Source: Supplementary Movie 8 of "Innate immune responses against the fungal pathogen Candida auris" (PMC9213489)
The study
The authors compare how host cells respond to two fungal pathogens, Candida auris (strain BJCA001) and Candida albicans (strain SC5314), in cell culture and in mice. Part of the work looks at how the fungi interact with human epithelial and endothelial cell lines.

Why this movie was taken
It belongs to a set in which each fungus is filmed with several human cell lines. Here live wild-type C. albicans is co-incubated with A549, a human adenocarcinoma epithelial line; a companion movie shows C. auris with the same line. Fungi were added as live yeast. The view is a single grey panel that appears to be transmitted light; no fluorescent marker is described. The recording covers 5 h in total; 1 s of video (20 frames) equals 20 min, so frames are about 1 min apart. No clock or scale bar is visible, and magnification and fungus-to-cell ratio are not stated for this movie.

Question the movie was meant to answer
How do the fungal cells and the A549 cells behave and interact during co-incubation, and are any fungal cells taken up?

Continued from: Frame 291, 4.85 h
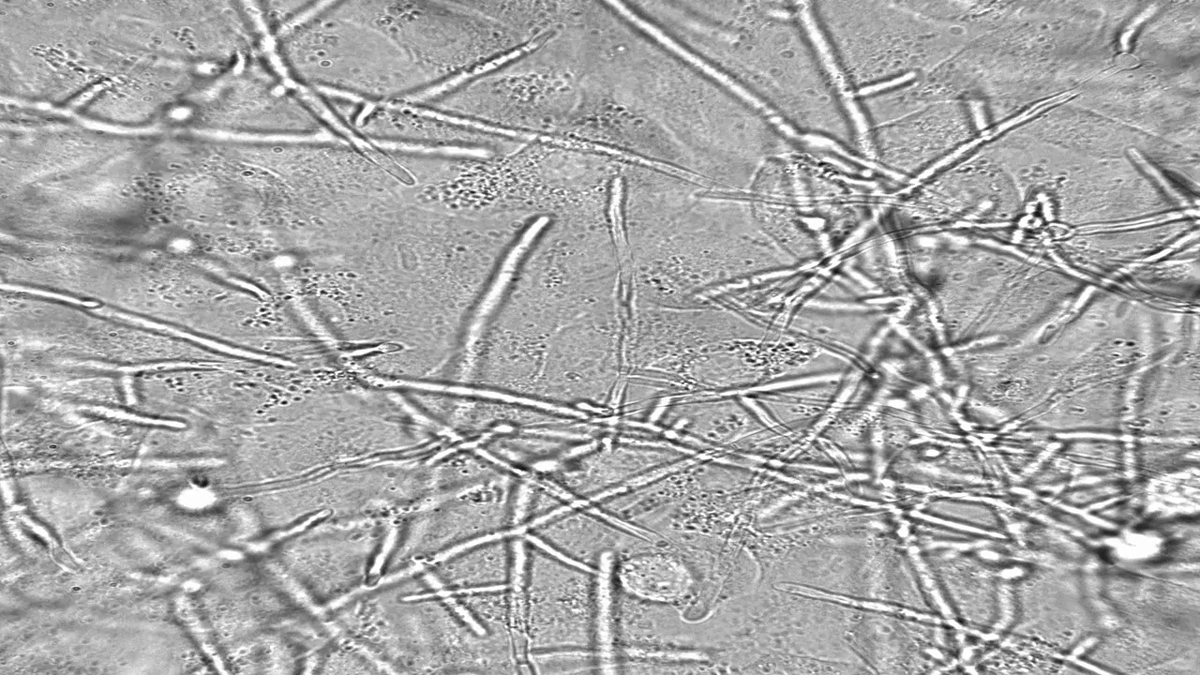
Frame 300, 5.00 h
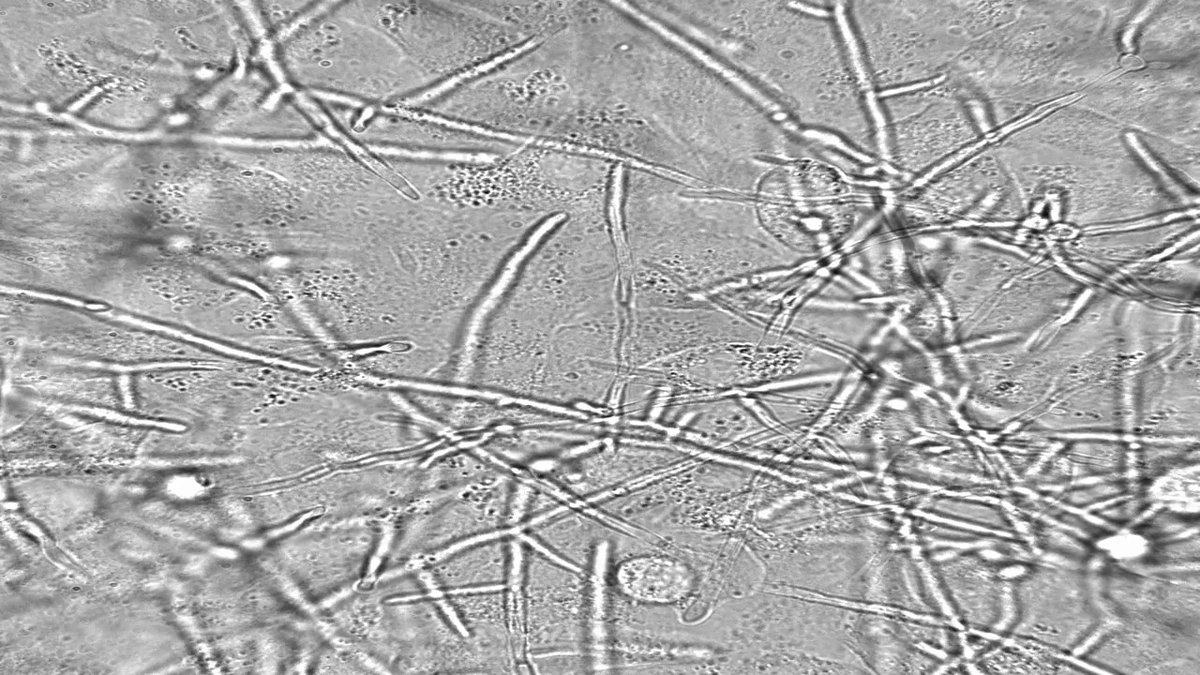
*C. albicans* is still extending apically as the recording ends. The left-side hypha advances steadily by more than a yeast width, into a granule-rich host region. The hypha beside the pale central one, the lower-right filament pointing inward and the thin tip left of the star each gain a little less. The upright hypha above the star shifts sideways with its side branch, so it slides or pivots as a unit.

The rounded outline above the star persists and sharpens without enlarging, which argues against progressive swelling; a rounded A549 cell, possibly in mitosis, is the simplest reading, and no cleavage is seen before the end. The pale hypha in the spread lower-middle daughter has nearly stopped advancing, its tip still capped by host margin. The round sister beside it remains compact; nothing in the movie shows whether she is alive.

Over 5 h, hyphal growth outpaced any visible uptake of yeast. A549 cells kept dividing despite contact, at least until about 3.65 h, most remained spread, and none clearly lysed. The margin-deforming hypha is the best sign of fungus within or beneath a host cell, but transmitted light cannot separate those.

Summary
Live *C. albicans* yeast on an A549 sheet (0.00 h) switched almost in unison to filamentous growth. Bulges appeared at about 0.1 h and germ tubes were common by 0.64 h. Steady tip advance with little change in mother yeast size shows apical growth, which in other work depends on Ras–cAMP/PKA signalling and Cdc42-directed secretion. Hyphae began crossing between clusters by about 1.1 h, formed a mesh by 2.8 h, and bore side branches by about 3.5 h. Weak anchorage made growth reshape the mesh: some mother yeast slid backward, bent shafts sprang free, and parts tilted or lifted.

The A549 cells remained active beneath it. Six clearly divided: three at 0.2–0.4 h, one at 1.6–1.8 h, one at 2.1–2.4 h that split into at least three daughters around a hypha, and one at the top edge at 3.58–3.65 h. Three more probably divided (beneath the star at 2.3 h, upper right at about 3.5 h, lower-right edge at 4.5–4.65 h), and one was still rounded above the star at 5.00 h. Most daughters respread. One stayed round from 0.4 h to the end without visibly lysing; her ragged look at 3.48–3.53 h came with a passing shadow. Most of the sheet remained spread.

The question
The movie answers the behaviour part clearly and the uptake part only partly. Comparing 0.00, 2.81 and 5.00 h shows yeast becoming a dense hyphal mesh over a persistent, still-dividing epithelium with no clear lysis. No convincing uptake of yeast was seen. The best candidate for host entry is a very pale hypha inside the outline of a spread daughter cell (from about 3.95 h). From 4.35 to 5.00 h its tip pushed that cell's margin into a finger that stayed wrapped round it, so the hypha was probably within or beneath the cell. Other candidates are weaker: the hypha at the curved host margin became clearer by 3.08 h, and the pale central hypha was refractile to its tip by 5.00 h. Transmitted light cannot separate inside from underneath, and there is no fungus-free control; in the companion *C. auris* movie with A549, rounded cells also persist to 5 h.

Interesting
1. A host margin stretched round an advancing hypha. In other work, elongating hyphae induce invasion pockets in epithelial membranes (PMC8755444). A pocket would explain the finger, but a hypha pushing up from underneath would too. Confidence is moderate that the margin is deformed, low for entry. Combine a membrane-labelled A549 line with inside–outside fungal staining and confocal sections.

2. One host cell divided several ways with a hypha among its lobes. Multipolar mitosis occurs in cancer cells without fungus (PMC2289843), so chance is the simplest explanation; physical obstruction of the spindle or cleavage is a guess. Confidence is high for more than two daughters, low for cause. Count multipolar divisions in histone- and tubulin-labelled A549 with live, yeast-locked or no fungus.

3. Mother yeast slid backward as tips advanced, most clearly between 3.3 and 4.2 h. Weak anchorage may divert growth force into sliding rather than penetration. Sliding is well supported; the effect on invasion is a guess. Compare adhesin mutants (*als3*Δ) with anchored cells, using inside–outside fungal staining and confocal sections.

